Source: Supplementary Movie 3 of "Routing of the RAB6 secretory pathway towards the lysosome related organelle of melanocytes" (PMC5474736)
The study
The authors use human MNT-1 cells, a pigmented melanoma line, together with primary human and mouse melanocytes, to test what the small GTPase RAB6 does in pigment cells. RAB6 is known from other cell types to sit on the Golgi apparatus and on Golgi-derived transport vesicles. Melanosomes are the organelles that make and store melanin.

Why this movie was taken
It is part of the live-imaging description of RAB6-positive vesicles in otherwise untreated MNT-1 cells. Cells express GFP-RAB6 (green) and mCherry-VAMP7 (red, a SNARE protein used as a melanosome marker). One merged panel, spinning-disc confocal, a single optical plane (0.3 µm), exposure 100-300 ms. The printed clock runs from 00:00 to 00:59, apparently min:s, over 200 frames (about 0.3 s apart if so); playback is 7 frames/s. Scale bar 5 µm. Arrowheads and coloured dots or dotted tracks are overlays added by the authors to point out and follow individual vesicles; they are not fluorescence.

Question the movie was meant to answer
How do GFP-RAB6 vesicles move over time, and how does their position relate to VAMP7-positive melanosomes?

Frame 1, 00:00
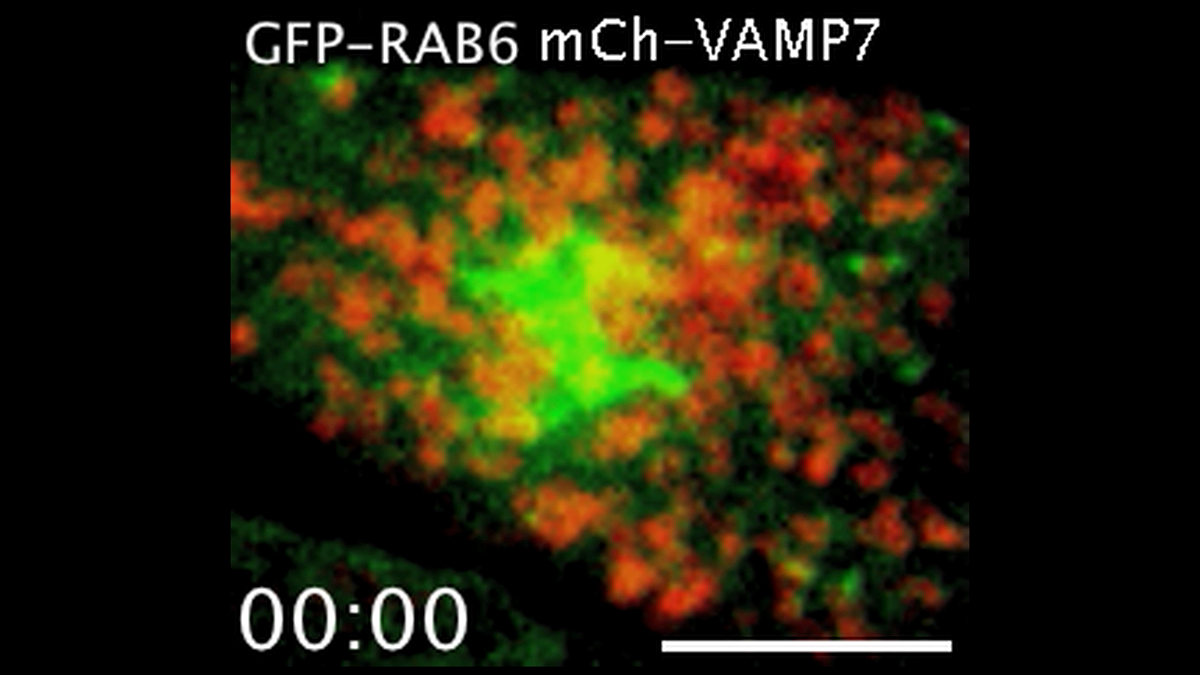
This pigment cell runs two linked membrane systems: a Golgi that ships newly made cargo, and a large population of melanosomes that need proteins such as melanin-making enzymes. RAB6, when GTP-bound, sits on Golgi membrane and departing carriers; in other cell types it recruits motors such as kinesin-1 that carry them along microtubules toward the periphery, where they dock and fuse. VAMP7 is a SNARE that helps carriers fuse with maturing melanosomes, so here it marks those organelles, though it can also sit on late endosomes and lysosomes. The movie asks whether RAB6 carriers simply pass the melanosomes or pause beside them, as a delivery route would require.

At the start, most membrane-bound RAB6 is held in a branched, compact Golgi about 4 µm across, and the weak haze elsewhere is probably cytosolic RAB6. VAMP7 organelles, many roughly half a micrometre wide, crowd around the Golgi and fill the cytoplasm to the cell edge. Signals overlap at the Golgi border, but packing this dense at light-microscope resolution cannot separate contact from proximity. A few RAB6 spots lie far out, including two flanking a VAMP7 organelle; these are probably carriers, but one frame cannot show their direction or whether they are docked.

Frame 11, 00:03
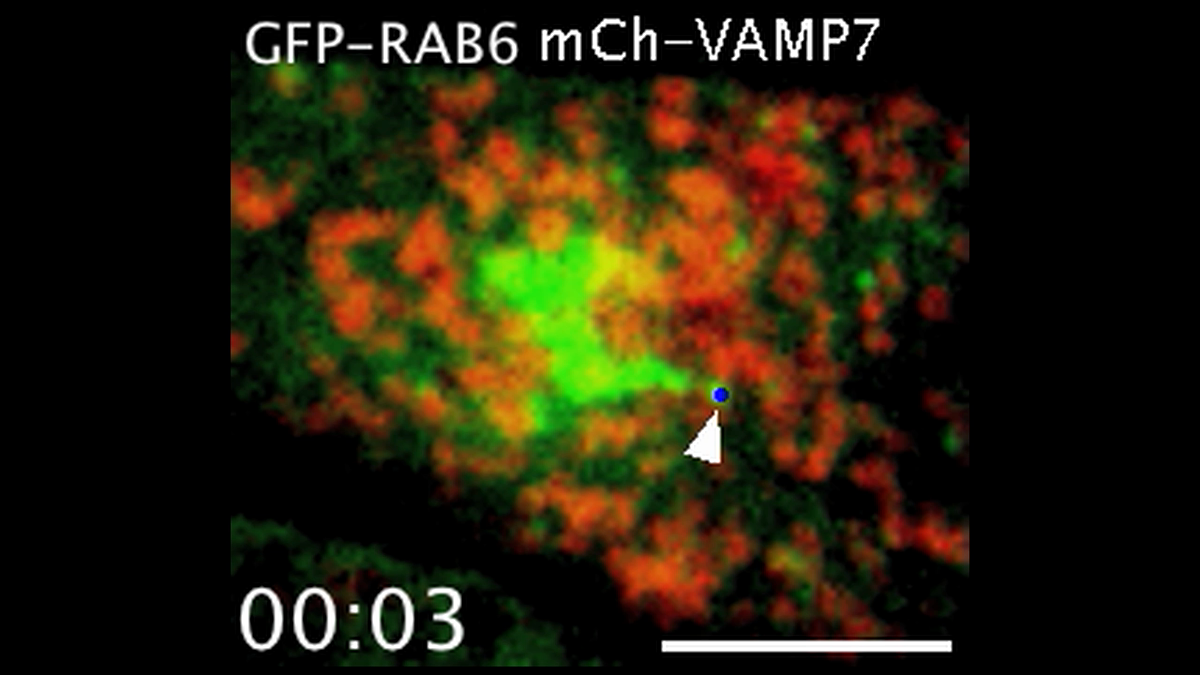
Two RAB6 carriers already behave differently. One is probably leaving the Golgi: the authors' dot first marks it at the tip of the Golgi's protruding arm, then it advances about 0.4 µm in well under a second and stalls beside VAMP7 organelles. The dot hides most of it, so whether a thin membrane neck still joins it to the arm is unresolved. In other cells, kinesin draws RAB6 membrane outward while myosin II helps sever it; incomplete fission or weak motor engagement could explain this stall.

An unmarked, dimmer carrier shows sustained travel. It moves outward about 2.5 µm in 1.5 s from beside the Golgi-side VAMP7 cluster, at a steady 1.7 µm/s, and passes other VAMP7 organelles without stopping. RAB6 vesicles in HeLa cells run at similar speeds (PMC7710357), so a microtubule motor is likely, though none is labelled.

Of the two RAB6 spots flanking a VAMP7 organelle, one stays close by and its partner dims but keeps its place at the organelle's edge. Lingering fits tethering, but the VAMP7 organelles mostly jostle locally, so neighbours may also arise by chance.

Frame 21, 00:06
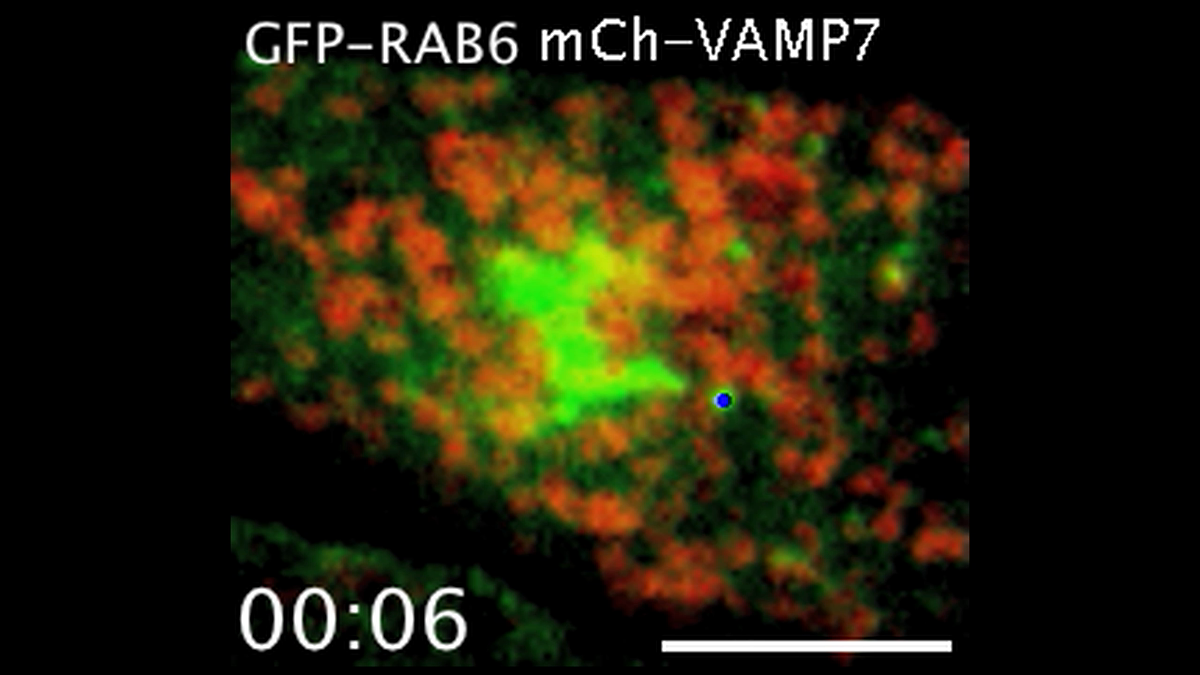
A RAB6 carrier far from the Golgi moves from beside a VAMP7 organelle to overlapping it. It first drifts about half a micrometre along a neighbouring organelle and back, then in the last half second or so shifts about 0.4 µm onto it. This fits a loosely held or searching carrier that then docks, although one vesicle passing above another would look alike. Its RAB6 signal is still compact, so fusion is not shown. Its dimmer partner stays at the organelle's other edge throughout, so it has been neither consumed by fusion nor released.

The tracked carrier moves barely 0.1 µm, while a gap of roughly half a micrometre of dim cytoplasm now separates it from the Golgi arm. It has therefore probably detached, so its stall may reflect tethering, crowding or weak motor engagement rather than incomplete fission. Another RAB6 spot also stays beside clustered VAMP7 organelles throughout.

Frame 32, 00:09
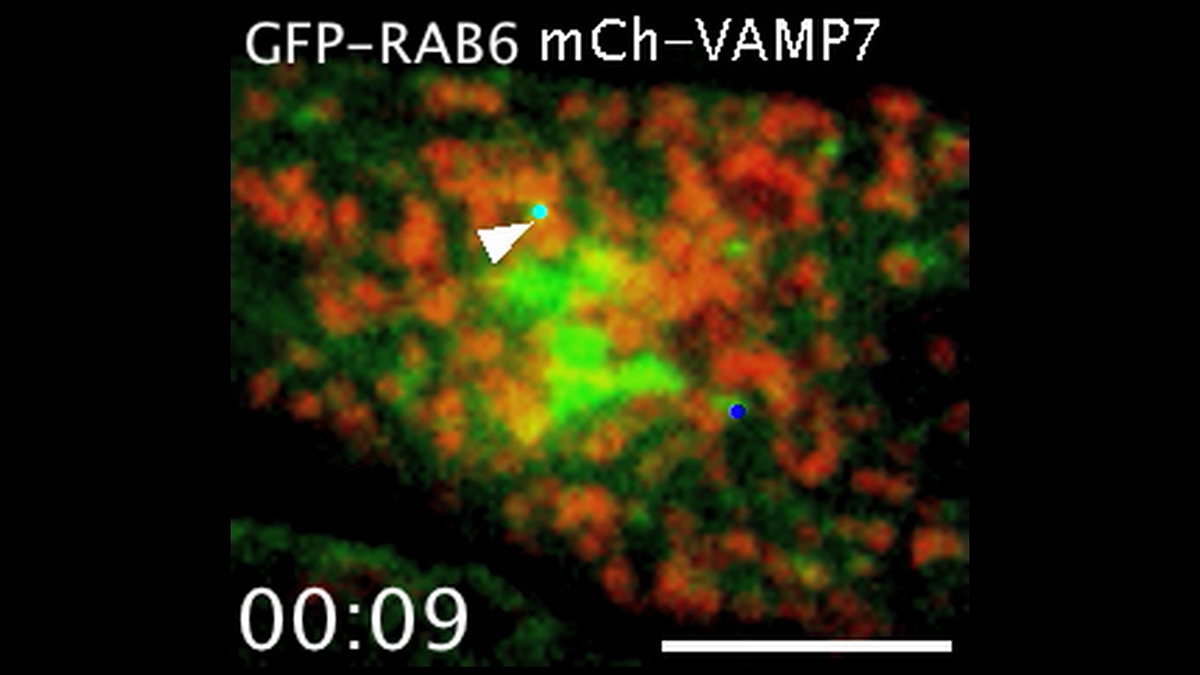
A second RAB6 carrier is probably setting out from the Golgi, this time straight into a crowd of VAMP7 organelles. The authors first mark it on the edge of the Golgi's upper lobe, where RAB6 membrane forms a small bulge; it moves about 0.4 µm in its first step and 0.7 µm within a second, and the bulge is no longer there. This fits a bud drawn off by a motor, but no neck is resolved and the distance is too short to prove transport along a track. The first carrier only creeps about 0.3 µm in three seconds, as expected if it is tethered or hemmed in by organelles.

The peripheral carrier I suggested was docking does not stay: its overlap with the VAMP7 organelle is lost within about a second, and RAB6 signal lies beside the organelle again. The encounter was therefore a brief contact or a pass above or below, with no sign of fusion. In contrast, the RAB6 spot beside clustered VAMP7 organelles near the Golgi has barely moved, making it the better candidate for tethering, although confinement could hold it equally well.

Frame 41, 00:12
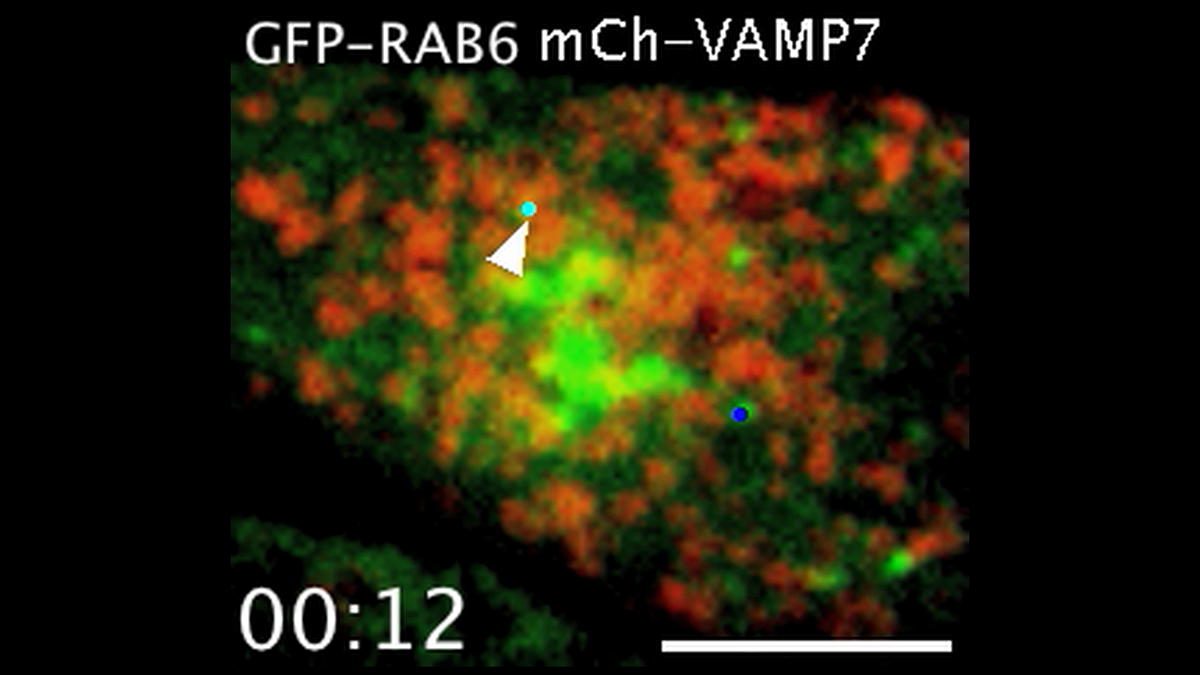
RAB6 carriers now show contrasting behaviour: those near the Golgi stay confined while others farther out travel, and not all in the same direction. A bright RAB6 spot becomes obvious at the cell's far side within the last second and, if it is one vesicle throughout, shifts about 0.6 µm inward within a fraction of a second, ending beside a VAMP7 organelle. Such speed suggests a motor on a microtubule. In other cells RAB6 can recruit dynein through Bicaudal-D as well as kinesin, so inward travel is plausible, but neither the motor nor the track is visible here. On the opposite side, two dimmer RAB6 spots move away from the Golgi, one about 1 µm in 1.5 s near the cell margin and another roughly 0.6 µm in about a second.

The second tracked carrier only wobbles, netting about 0.2 µm over three seconds among VAMP7 organelles, which weakens my suggestion that it was setting out on a run. The first barely moves, and the spot beside clustered VAMP7 organelles also persists. Tethering or crowding could explain all three; none shows fusion.

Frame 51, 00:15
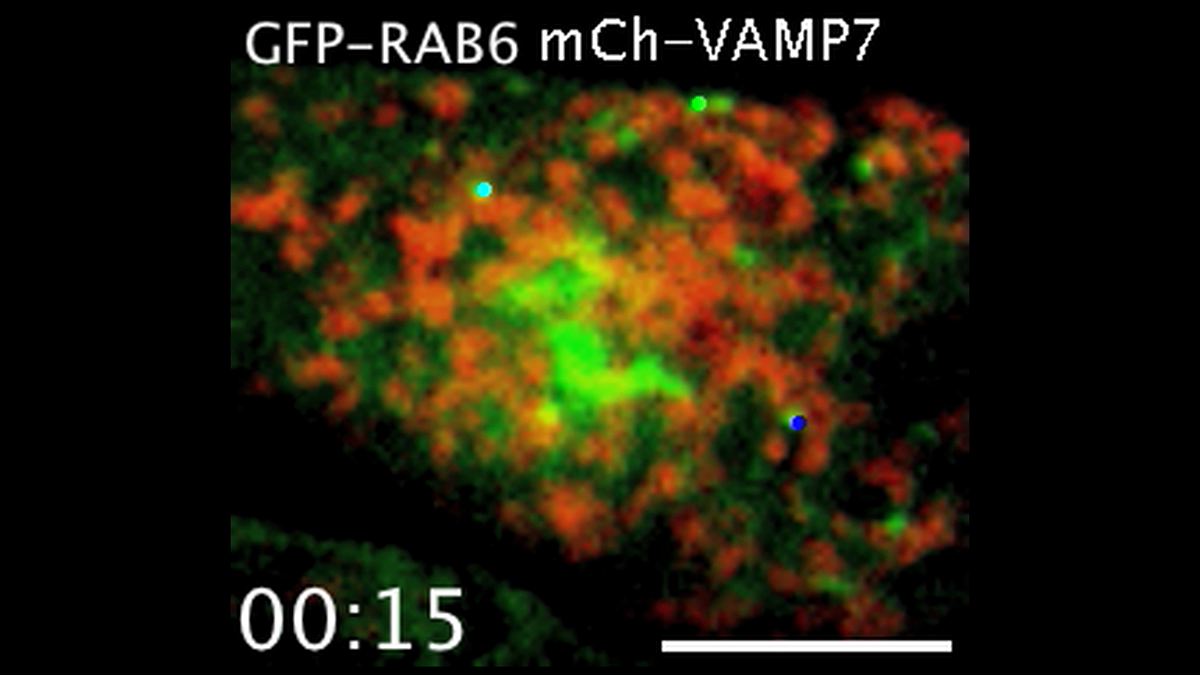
A third RAB6 carrier makes a long run and briefly shows how it leaves the Golgi. As it sets off from just beyond the upper lobe, a thin RAB6 process about 1 µm long trails behind it to the Golgi and is gone a third of a second later. This fits a tubule drawn out by a motor, probably kinesin, then cut or retracted; in HeLa cells, blocking RAB6 carrier fission leaves such tubes attached (PMC5665954). The carrier travels roughly 3 µm in about two seconds, heading to the cell edge and turning along it, with a slower stretch midway. It passes many VAMP7 organelles without stopping, so proximity alone does not hold a carrier. It ends against another RAB6 spot that has itself just reached the edge.

Both stalled carriers also restart, each moving about 0.5 µm in 0.6 s. The second then slows and parks among VAMP7 organelles, while the first creeps on, netting 1 µm outward. Their stalls were therefore reversible, through temporary tethering, crowding or motor disengagement, and I doubted the second carrier's departure too readily. The bright far-side spot only drifts about 0.7 µm, so its inward run did not continue.

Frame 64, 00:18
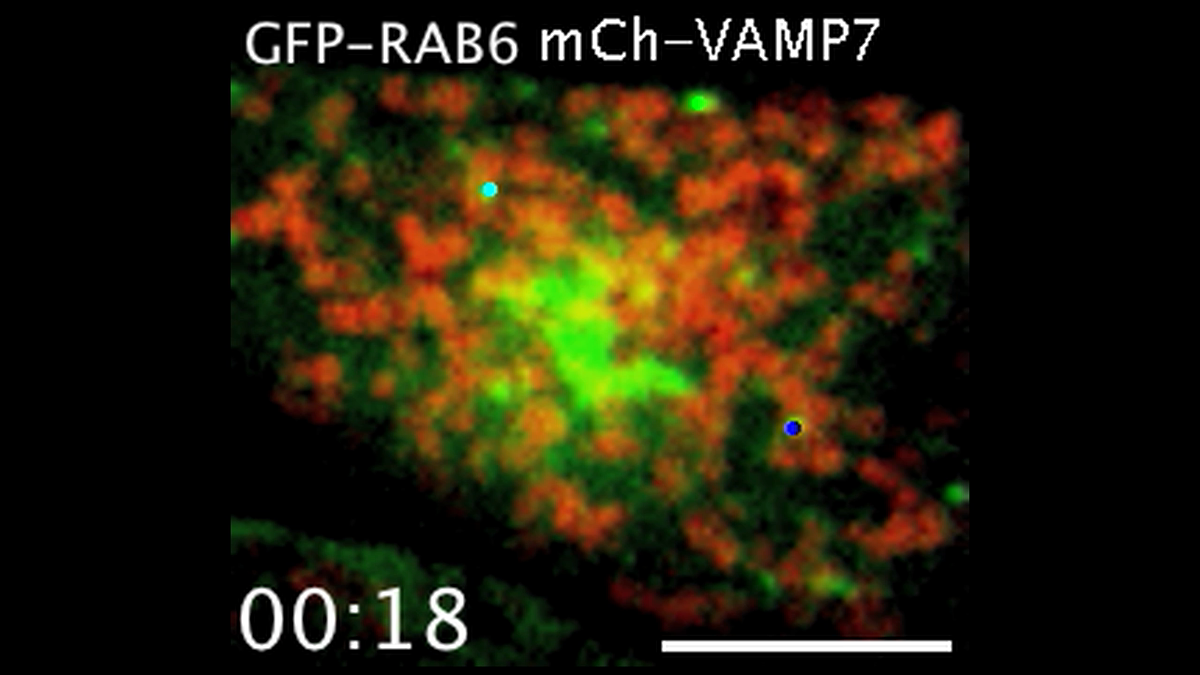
RAB6 traffic runs toward the Golgi as well as away from it. An unmarked carrier leaves the neighbourhood of an isolated peripheral VAMP7 organelle and travels about 3.6 µm inward in under three seconds, reaching 1.7 µm/s, as dynein could drive it, though neither motor nor track is labelled. It ends at the Golgi border, where fusion cannot be told from arrival. On the way it passes over the RAB6 spot beside clustered VAMP7 organelles near the Golgi, so that spot seems to brighten for a moment. The spot then dims and overlaps VAMP7, through early docking or a focus change. Another RAB6 spot stays on the isolated organelle as the runner departs.

The long-range carrier has stopped at the cell edge and can no longer be separated from the RAB6 already there; the joint signal slides about 0.4 µm along the edge and back. In other cells RAB6 vesicles dock at the cortex through ELKS before fusing, but ELKS is unlabelled here and the compact signal shows no fusion. The two other tracked carriers wobble within roughly 0.3 µm among VAMP7 organelles. Toward the cell's far end, a peripheral RAB6 spot lingers, then moves about 1 µm outward and leaves view, consistent with kinesin re-engaging.

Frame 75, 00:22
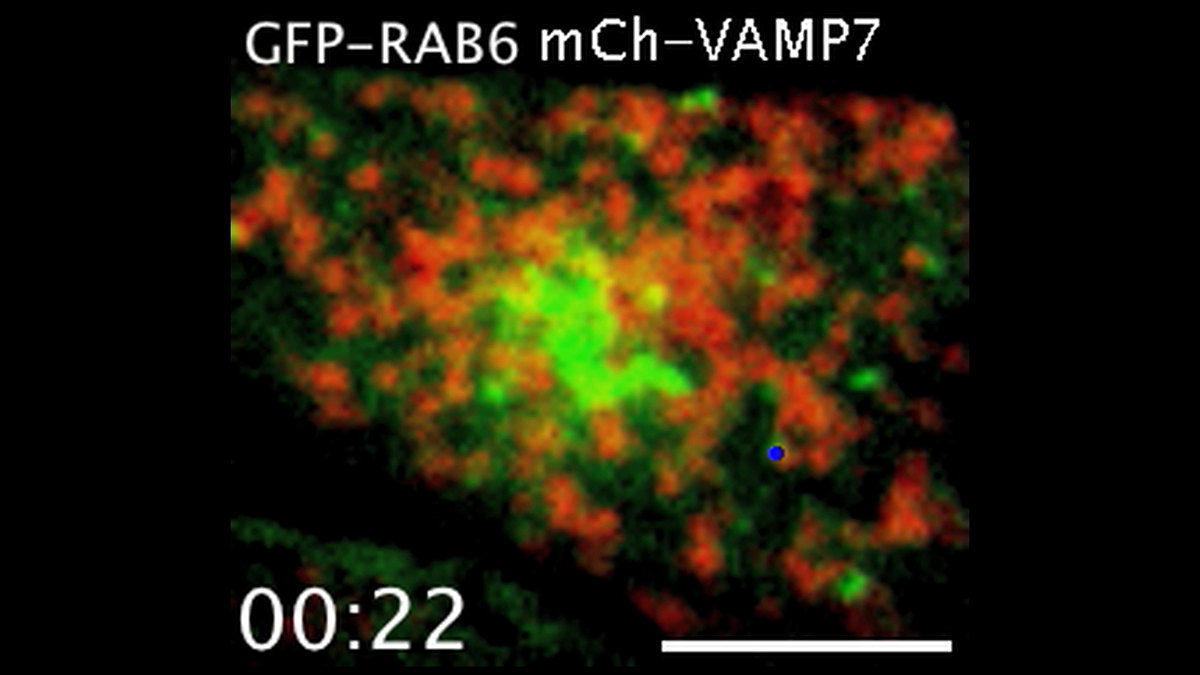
A second RAB6 carrier now runs toward the cell centre. It enters from the sparsely populated far side and travels about 1.6 µm toward the Golgi side in under two seconds, starting near 1.4 µm/s and then slowing. Its stretched shape and sustained direction fit pulling along a microtubule, probably by dynein, although a kinesin on a differently oriented microtubule could do the same. Its origin is unseen, so whether it is recycling or merely reversing is unknown.

At the cell edge the authors stop marking the parked carrier, and RAB6 persists there as a two-lobed rod, as two adjacent carriers would appear; complete fusion with loss of RAB6 has not occurred. The second tracked carrier drifts about 0.4 µm toward the Golgi and is left as a dim, elongated RAB6 patch when its marking ends. The first shifts about 0.5 µm along its VAMP7 cluster. Near the Golgi, RAB6 signal that had overlapped VAMP7 is distinct again, weakening my suggestion of early fusion. The RAB6 spot on the isolated peripheral VAMP7 organelle stays within about 0.4 µm of its centre and shifts with it, as tethering would predict.

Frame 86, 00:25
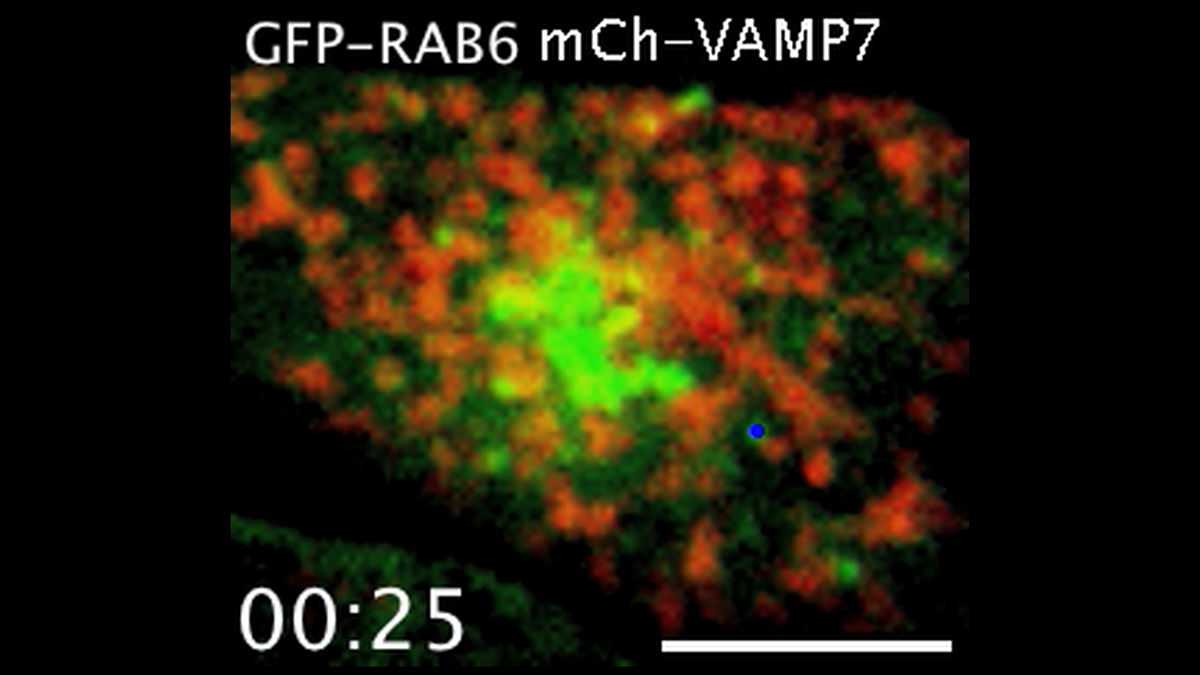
RAB6 carriers keep meeting melanosomes without visibly committing to them. Out in the cytoplasm, a faint RAB6 spot caps one small VAMP7 organelle for roughly a second, then RAB6 signal appears about half a micrometre beyond it. This looks like brief contact and release, though a pass above or below fits too. Closer in, a RAB6 carrier, if one spot throughout, moves from beside the Golgi about 1 µm outward in two seconds and ends against a VAMP7 cluster. Its halting path suggests short motor-driven steps, too recent to call docking. The RAB6 spot on the isolated peripheral VAMP7 organelle is the exception: it keeps its place at that organelle's edge, sometimes overlapping it.

The first tracked carrier creeps about 0.5 µm back toward the Golgi, too slowly to need sustained motor pulling; drift with neighbouring organelles could suffice. The inward-running carrier reverses, moving about 1.5 µm back outward along nearly the same path in just under a second until it leaves view, as expected if opposing motors alternate. At the cell edge, the RAB6 rod persists, consistent with carriers waiting without completed fusion.

